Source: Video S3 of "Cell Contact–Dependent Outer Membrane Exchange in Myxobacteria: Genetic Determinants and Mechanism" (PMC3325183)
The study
The authors study how cells of this soil bacterium interact in dense, surface-grown communities. They mix strains that differ in motility and in the gene traA, which is predicted to encode a cell envelope protein, and examine the mixed colonies.

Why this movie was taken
It is one of three movies comparing strain mixtures that differ in which partner carries working traA. Here a nonmotile strain with traA disrupted (DW1419) is mixed 1:1 with a strain that has A (adventurous) but not S (social) gliding motility and intact traA (DK8615). The mixture was spotted on a nutrient agar pad (½ CTT) with 3 mM CaCl2 and kept at 33°C for 48 h before filming. Single panel, phase contrast, 20× objective; there is no fluorescent marker, so the two strains are not distinguished by colour. Pictures were taken every 30 s for 21 min. No clock or scale bar is visible in the frames supplied; M. xanthus cells are rods about 0.5 × 6 µm.

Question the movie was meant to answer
How do cells in this mixture behave after two days on agar, both in groups and as single cells?

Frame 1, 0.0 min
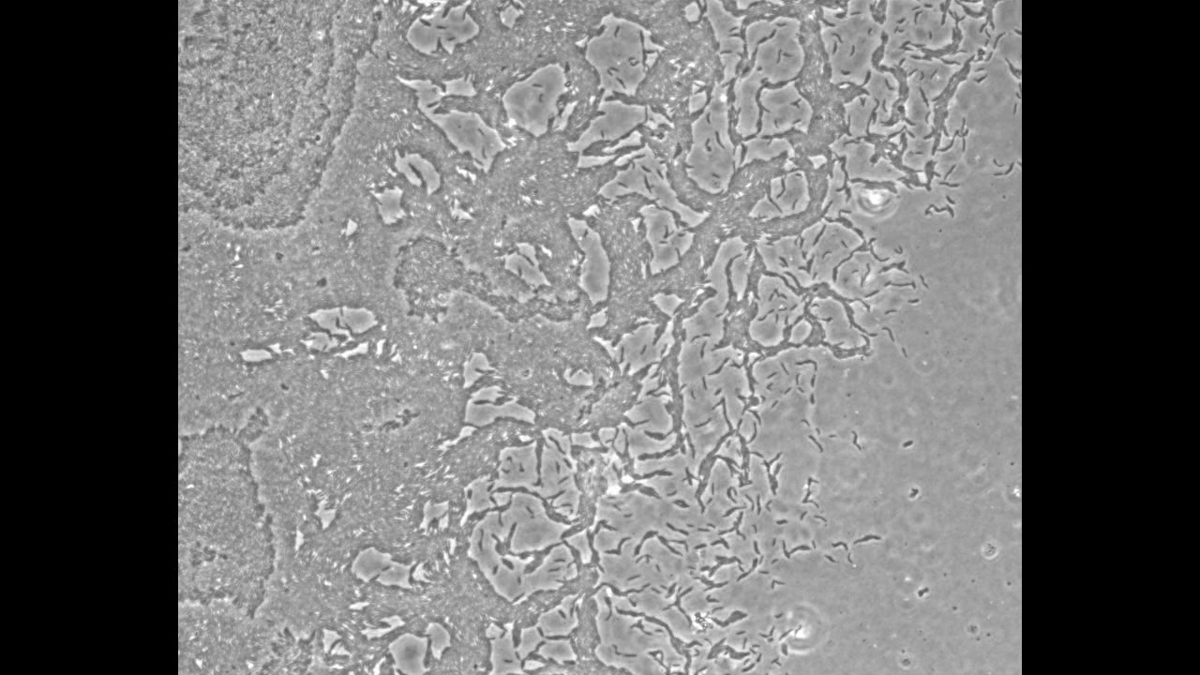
This is the edge of a two-day *Myxococcus xanthus* colony, where a packed community thins into flares, small groups and single rods on open agar. Cells of this species normally glide by two systems. In S motility, type IV pili extend, attach to neighbours or matrix and retract, pulling cells along in groups. In A motility, envelope-spanning motor complexes push against the substrate, so even an isolated cell can move along its long axis, leaving slime that others may follow. DK8615 has only the A system, and DW1419 has neither. TraA is a predicted envelope protein; related work shows that it lets touching cells exchange outer-membrane material, and that both partners need it. With traA disrupted in the nonmotile partner, the movie probes whether the motile cells still behave freely in mixed company.

The colony has already spread: inner cells form a nearly continuous sheet, with coarser, step-edged areas that are probably extra layers. Further out, cells align into branching streams enclosing bare agar, with lone rods inside these gaps and beyond the front. The outermost cells are probably DK8615, since DW1419 cannot glide there itself, but phase contrast cannot identify strains, and one frame cannot show who is moving.

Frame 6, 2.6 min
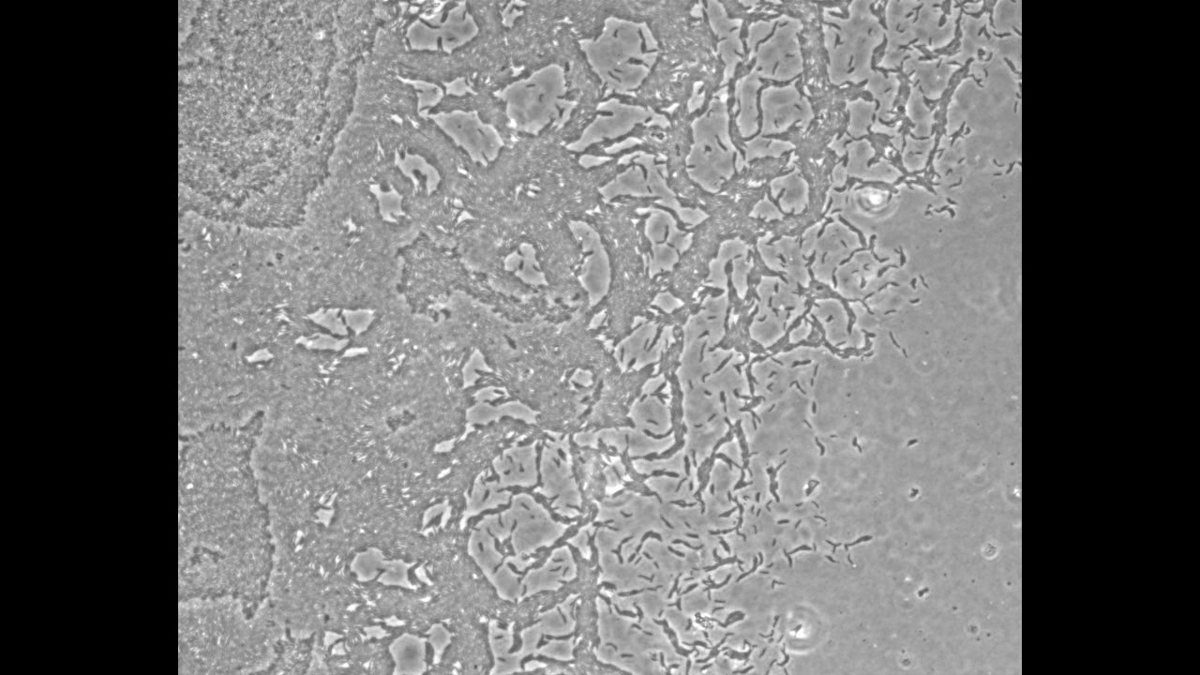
The motile cells are actively rearranging the colony edge without yet extending it. Within the swarm, rods glide along the streams and into and out of the bare gaps. Small pockets close or change outline, a strand of aligned cells thickens across one of the lower gaps, and a patch of piled cells in the central sheet shrinks to a narrow streak while a new dark streak grows beside it, probably a few cells climbing onto others. *M. xanthus* takes hours to divide, so growth cannot do this in under three minutes. Gliding can: A-motile cells typically move at about 2 µm per minute (PMC10803039), about a cell length over this interval. Since only DK8615 has a working motor, it is probably driving these changes, possibly nudging DW1419 cells along.

Single rods at the edge are of two kinds. Many have barely moved, and could be paused A-motile cells or DW1419 cells pushed outward earlier. A few do move: just beyond the front, one isolated rod glides along its long axis by about 4 µm toward a still neighbour. With no cell in contact to push or pull it, that is what A motility should look like, so some outermost cells are probably DK8615.

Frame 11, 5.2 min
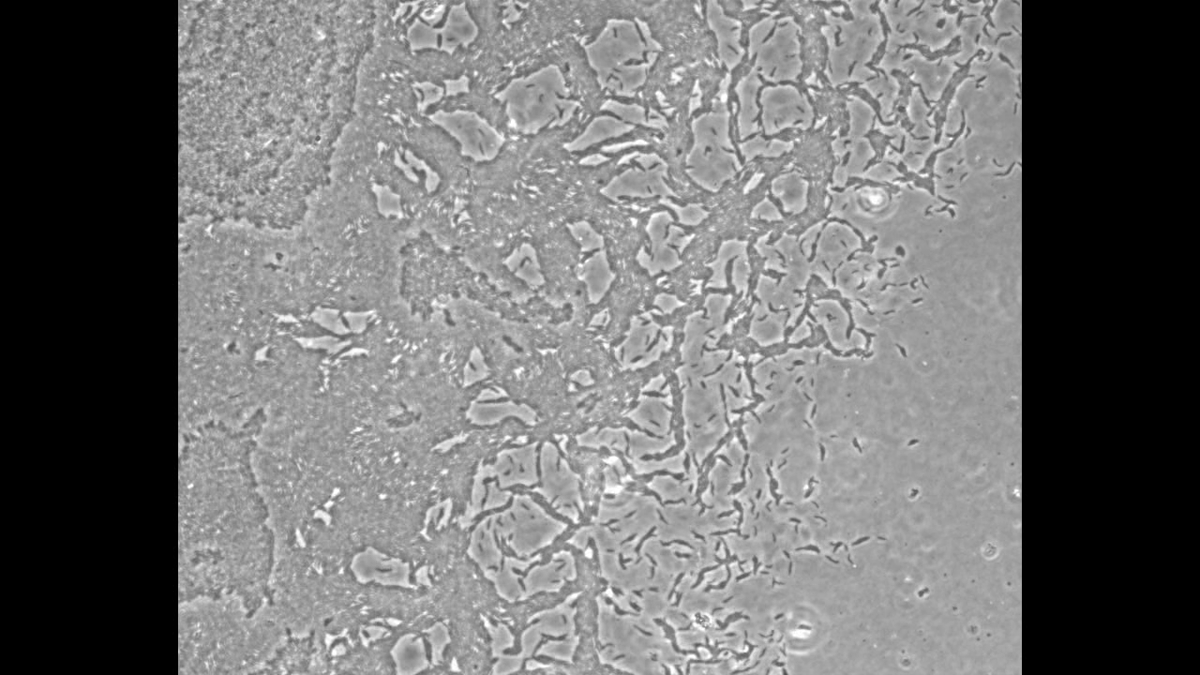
The motile cells are still remodelling the network from within, mainly by bridging bare agar. In the central sheet, cells enter a long crescent-shaped gap from its side and, by about 4.2 min, span its waist. The gap stays split into two pockets. A smaller pocket nearer the colony interior is likewise reduced to narrow slits. Cells move both into and out of gaps, rather than the sheet simply filling them.

Cells also pile up in places: the dark streak in the central sheet lengthens to about 11 µm, roughly two cell lengths, and other dark spots enlarge toward the interior, probably starts of new layers.

Crossing only a cell length or two fits A motility. DK8615 lacks S motility, so pulling by pili is an unlikely cause; later cells probably follow slime trails and align along their neighbours. DW1419 cells may be carried along passively.

The outer front again gains almost no ground, but single cells there can travel. One rod leaves a flare and glides onto open agar at about 2 µm per minute, and the lone rod seen earlier slides up against its still neighbour and stacks beside it. Motion inside the swarm thus produces local exchange, not net spreading, while a few isolated cells, presumably DK8615, move on their own.

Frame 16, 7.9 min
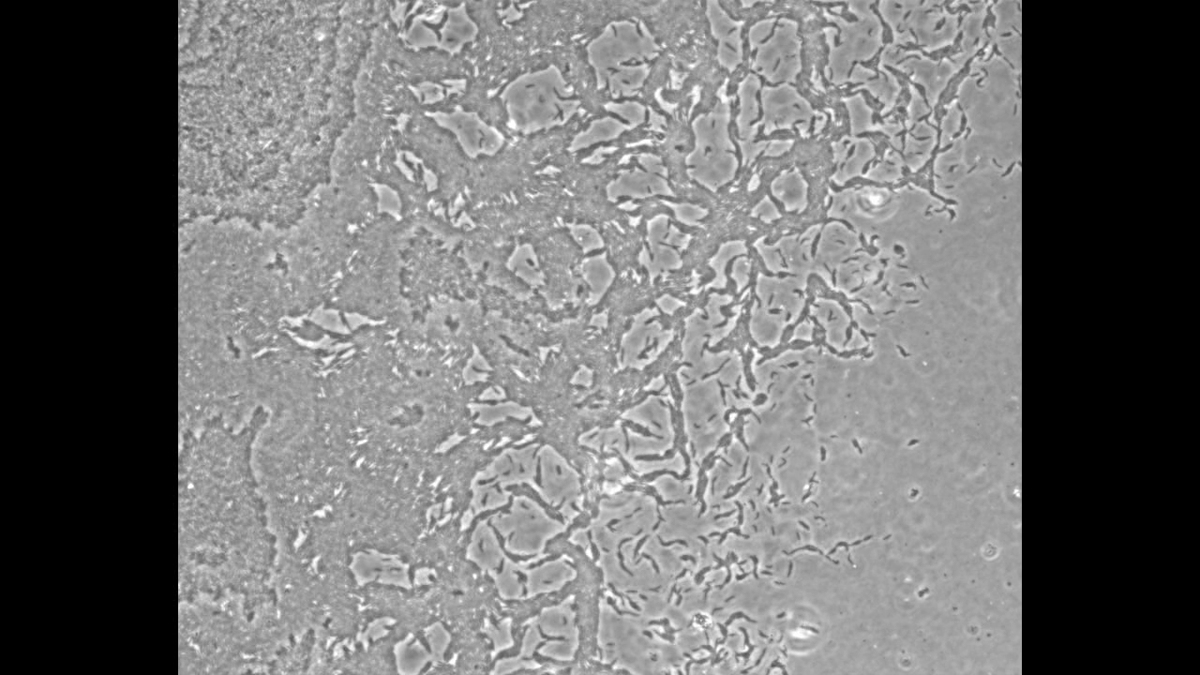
The motile cells keep turning over the network: they leave some bridges, hold others, and open new gaps in what was continuous sheet. In the lower network, the strand across the upper pocket stays but comes loose from the stream below it, while the main trunk nearby thickens, as cells probably join it. Toward the interior, another gap loses a dividing strand, and a pocket at the network's inner margin shrinks to slits. The bridge across the crescent gap persists, showing that some arrangements outlast several minutes. The dark spots toward the interior keep growing, one now a streak a couple of cells long, so cells are probably still piling onto a second layer there.

This balance fits A-motile cells that move along neighbours and reverse. In other work on nutrient-rich surfaces, *M. xanthus* reverses about every 10 minutes (PMC11754464), which would limit net advance, though I cannot follow single reversals inside the sheet.

At the front, one flare links up with cells just beyond its tip. Most isolated rods stay put, but the rod that left a flare continues outward across open agar at about 2 µm per minute, with no cell touching it.

DK8615 thus probably remains active, in groups and singly, beside its traA-disrupted partner; whether intact TraA would change that needs the companion movies.

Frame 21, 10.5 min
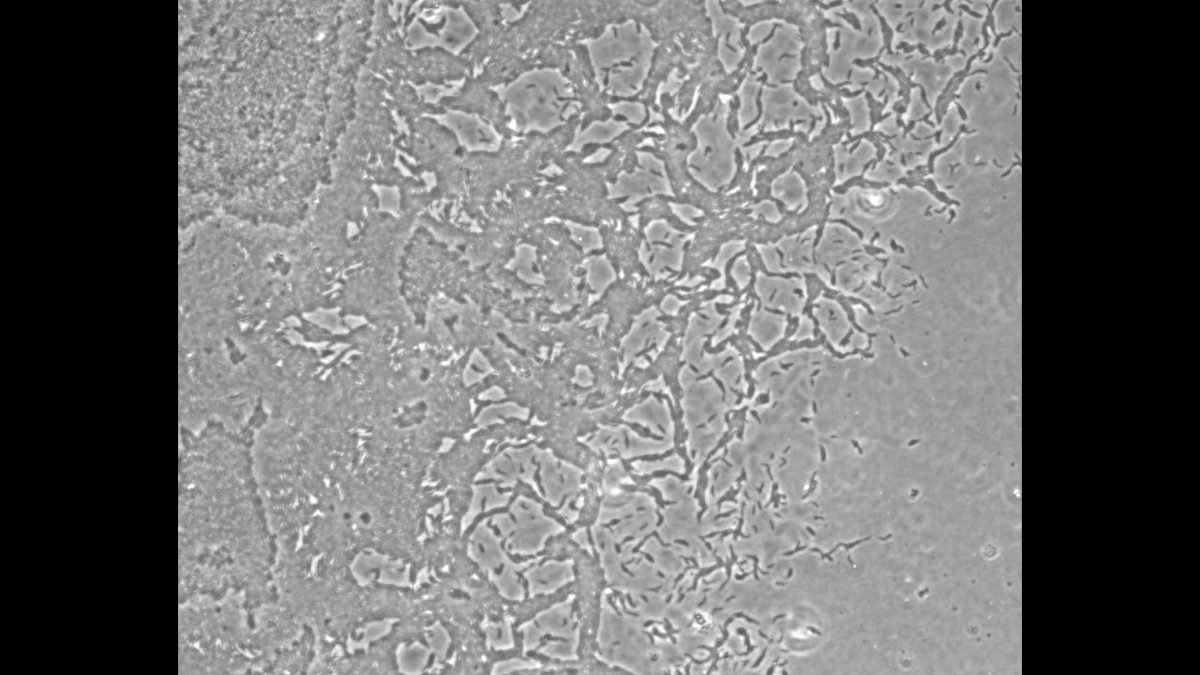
The motile cells keep regrouping within the network, and in the upper part they gather into broader streams. By about 9.5 min a strand crosses one elongated gap there and cuts off its outer end, and it is still in place at 10.5 min. The crescent gap changes outline while its bridge holds. Rods gliding along their long axes, packing side by side and probably following shared slime, could do this without pili. Many fine slits in the inner sheet fade, but the focus is softening, so I do not read that as the sheet tightening.

In the inner sheet, two new dark spots appear and the older ones widen, so cells are probably climbing onto their neighbours at several separate places.

Single cells behave less uniformly. Some rods at gap margins reposition, and the rod beyond the front keeps gliding outward, nearing another small group. A few lone rods inside bare pockets hold their places while the surrounding walls shift. A motility should let an isolated cell glide, so these may be DW1419 cells stranded without a working motor, or paused DK8615 cells.

The outer front still barely advances, so this remains local rearrangement.

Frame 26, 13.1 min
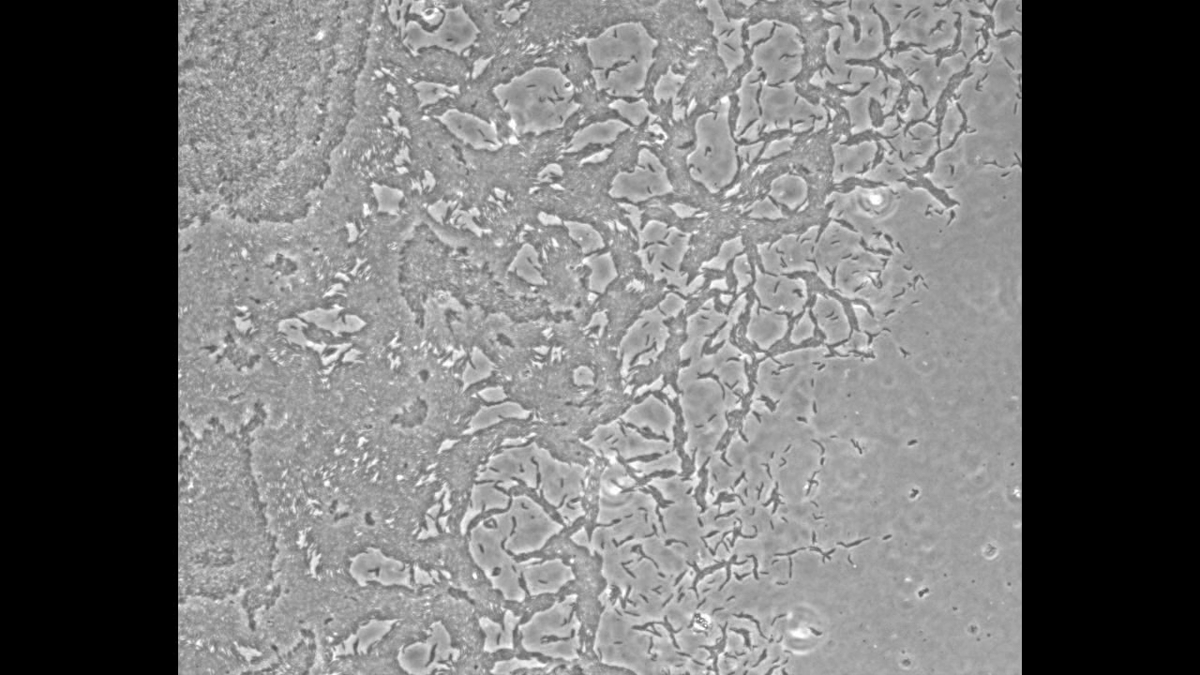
The motile cells go on exchanging places around the pockets while dark patches in the inner sheet widen into rings. A patch toward the interior that was a narrow streak spreads, and one nearer the mid-sheet becomes a dark-rimmed arc around a textured centre, as expected if a second layer is expanding outward from where cells first climbed. Fine slits look sharper across the inner sheet, but they sharpen everywhere at about 12.1 min as the focus is reset, so this is not evidence that cells are parting.

Other changes do not depend on focus. A pocket in the mid-sheet becomes more triangular as cells shift along its margin, another toward the edge loses the cells projecting into it, and the lower end of the main trunk narrows, probably as cells glide out.

At the front, the gliding single rod reaches two other rods by about 12.6 min, having covered roughly 19 µm in 10.5 minutes, or 1.8 µm per minute. That fits an A-motile DK8615 cell moving without help from neighbours. By contrast, a lone rod in a large upper pocket still holds its place, as do most outlying rods. Persistent immobility makes a long-paused motile cell somewhat less likely than a stranded DW1419 cell, without settling its identity.

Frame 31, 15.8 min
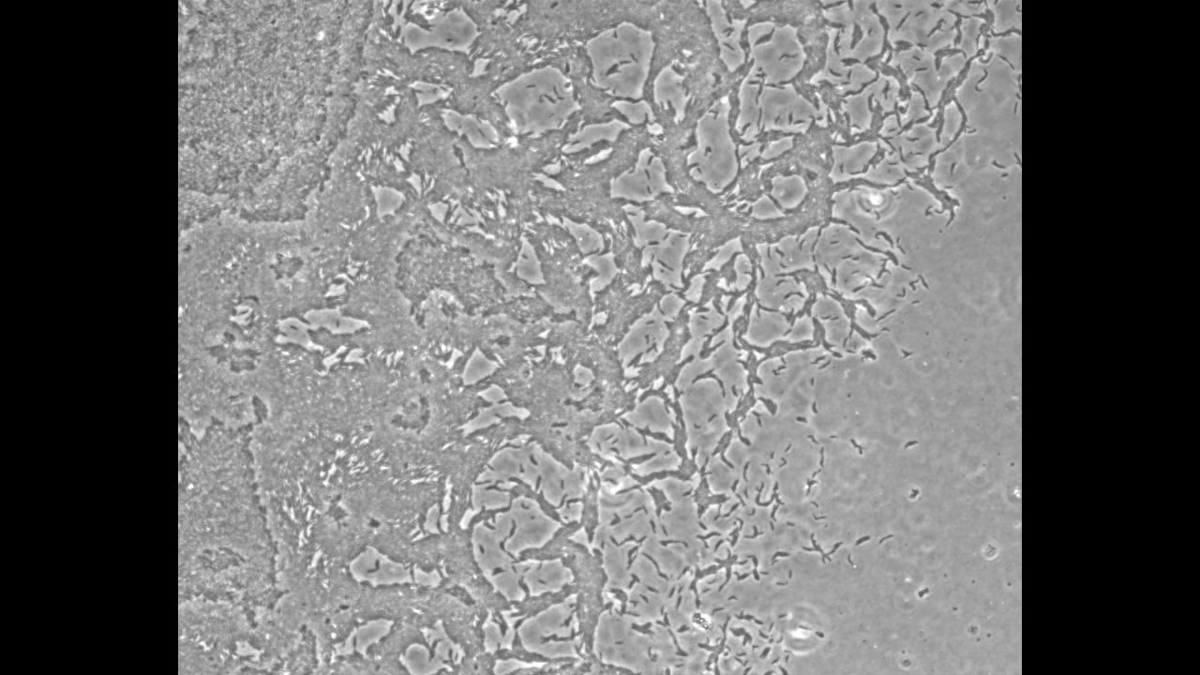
The motile cells are closing some spaces and opening others in the inner sheet while contacts come apart at the edge. In the mid-sheet, cells close in on a long narrow pocket and by about 14.7 min reduce it to slits; a neighbouring pocket becomes notched as cells push in from its side. Overall, slits and small pockets in the sheet open by about a tenth in bare area at steady focus, so here neighbouring cells probably do part. At the same time the dark-rimmed patches persist, and a small new dark streak appears beside one mid-sheet pocket, probably a few cells climbing onto others. Cells leaving the base layer for upper layers might thin it, but that is a guess.

Nearer the front, cells in the outer arm of one looped stream separate into smaller groups, a thin chain of outlying rods breaks up, and a flare's tip splays without clearly advancing. Individually driven DK8615 cells leaving or reversing could produce this, perhaps leaving nonmotile DW1419 neighbours behind. Weak cohesion without pili might contribute, but is untested here. Many farther-out rods remain still, so activity beside a traA-disrupted partner still yields exchange rather than visible spreading.

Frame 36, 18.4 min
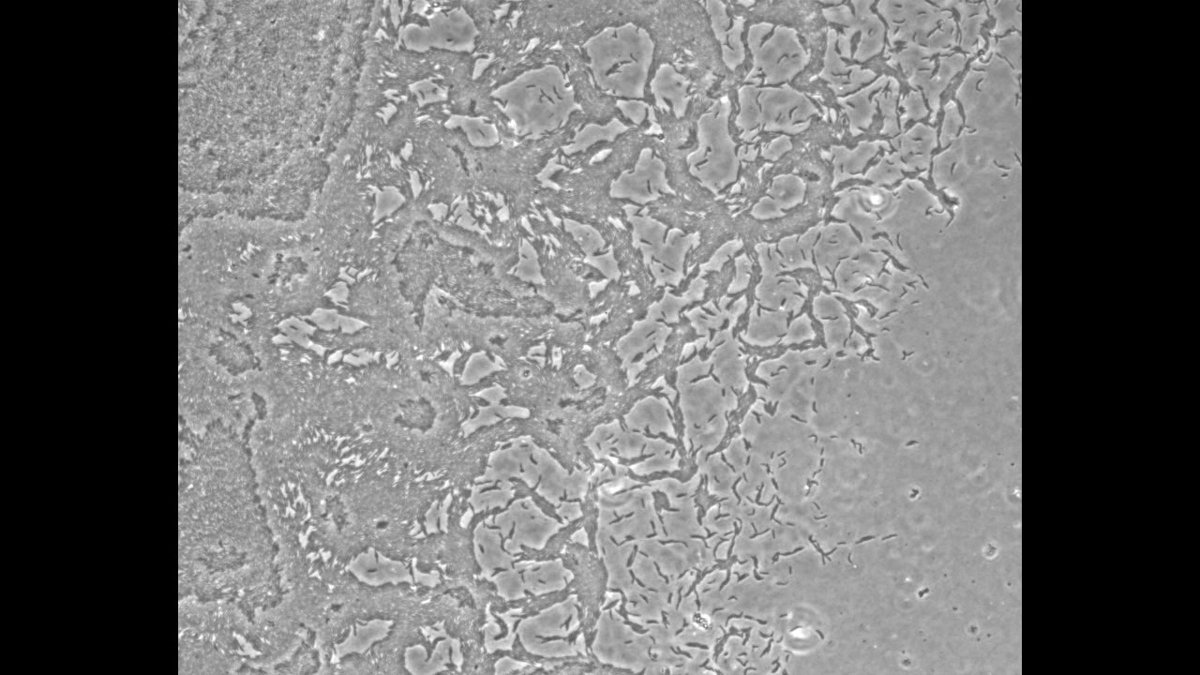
The motile cells are now dismantling thin partitions in the outer network while probable second layers keep expanding in the inner sheet. In the mid-network, cells forming strands between small pockets pull away or shift along the walls, so by about 17.3 min the spaces run together into elongated gaps aligned with neighbouring streams. In the looped stream nearer the front, an inner dividing strand comes loose from the wall and opens the pockets toward each other. Rods leaving along existing streams would produce this, as A motility drives each cell along its long axis.

Toward the interior, dark patches that began as spots a few cells wide now show a dark rim around a textured centre, as if cells were spreading outward on top of the sheet. The step-edged patch in the central sheet looks crisper along its margin, but it was there from the start and its far end has gained little, and a focus change at about 17.3 min contributes. The crescent gap's bridge still holds.

The front and most far-out rods again stay nearly in place; the rod tipping one outlying chain has crept only about a body length since the start. Active cells, presumably DK8615, thus keep reshaping the interior while the front stays almost fixed.

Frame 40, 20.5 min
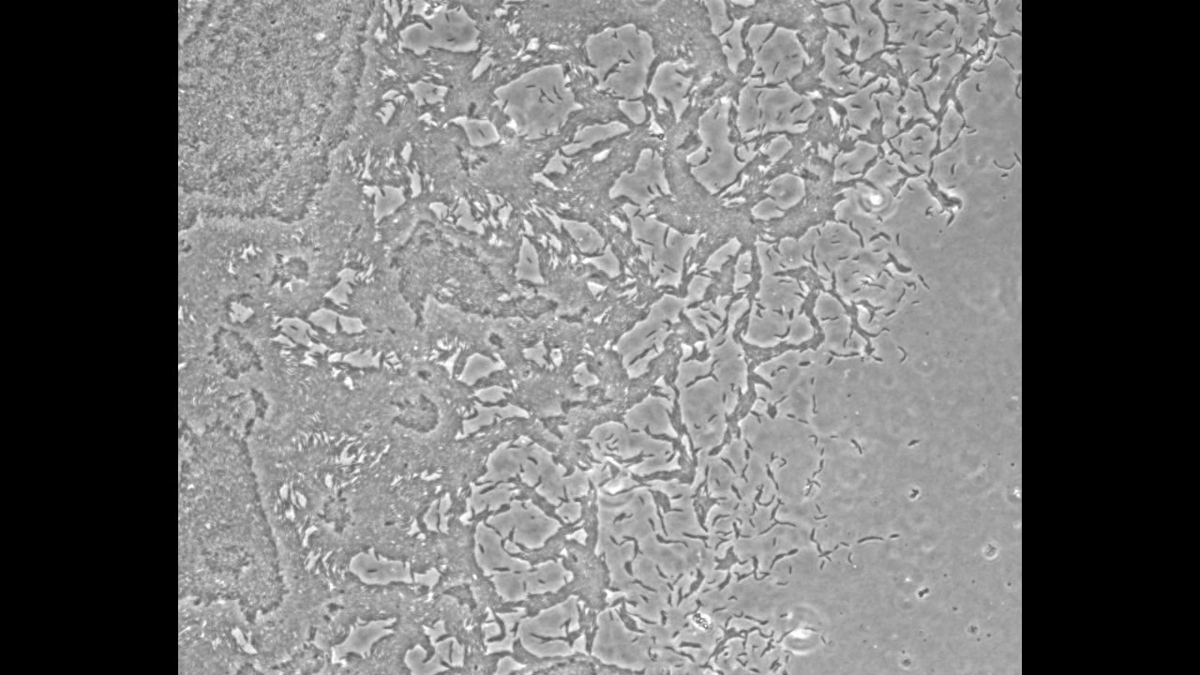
The motile cells are still rearranging near the movie's end. In the mid-sheet, cells close the narrow neck of the lower crescent pocket by about 19.4 min, leaving two pockets, while the bridge across the crescent's waist persists. Slits elsewhere in the inner sheet remain open overall, so cells are not simply filling the bare spaces. DK8615 cells gliding along packed neighbours probably do this, with DW1419 cells perhaps carried along.

The probable second layers develop unevenly. The large step-edged patch in the central sheet gains no ground and its margin breaks up at one end, while the dark-rimmed patch nearest the interior opens into a broader ring, some 25 µm across.

Rods inside the large upper pocket remain largely in place, and the front again shows no clear advance. Overall, groups remain active after two days beside a traA-disrupted, nonmotile partner, whereas many isolated cells hardly move and a minority glide. That fits DK8615 escaping TraA-dependent inhibition: in later work a nonmotile strain with matching traA blocked swarming of a motile strain, while one lacking traA did not (PMC3820747). This movie alone cannot show that TraA is the cause.

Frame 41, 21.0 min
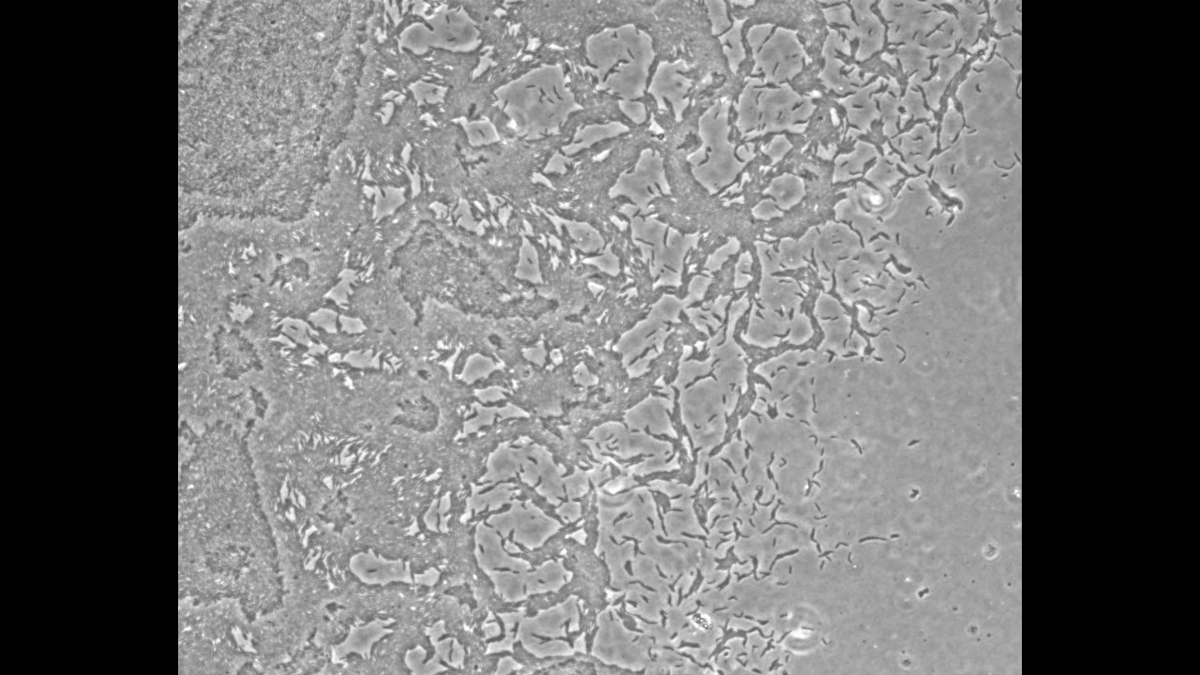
The dense sheet keeps changing in this last half-minute at the same pace as in earlier ones, although the network's layout hardly alters, as expected when A-motile cells cover only about a micrometre, less than a body length. Small shifts are scattered throughout the packed inner sheet and along pocket margins, while the interiors of the larger pockets stay almost unchanged. A single rod inside the roughly triangular mid-sheet pocket, for example, stays put. Steps of this scale, probably taken by individual DK8615 cells within the sheet, add up over minutes to the bridges and openings seen earlier.

The crescent gap's bridge, the lone rods inside several pockets and the outer front all hold their places. Half a minute cannot separate a stranded DW1419 cell from a paused DK8615 cell, so their identity stays open. The movie therefore ends with cells still moving locally in the dense sheet and no visible spread, consistent with DK8615 staying motile beside a partner lacking TraA.

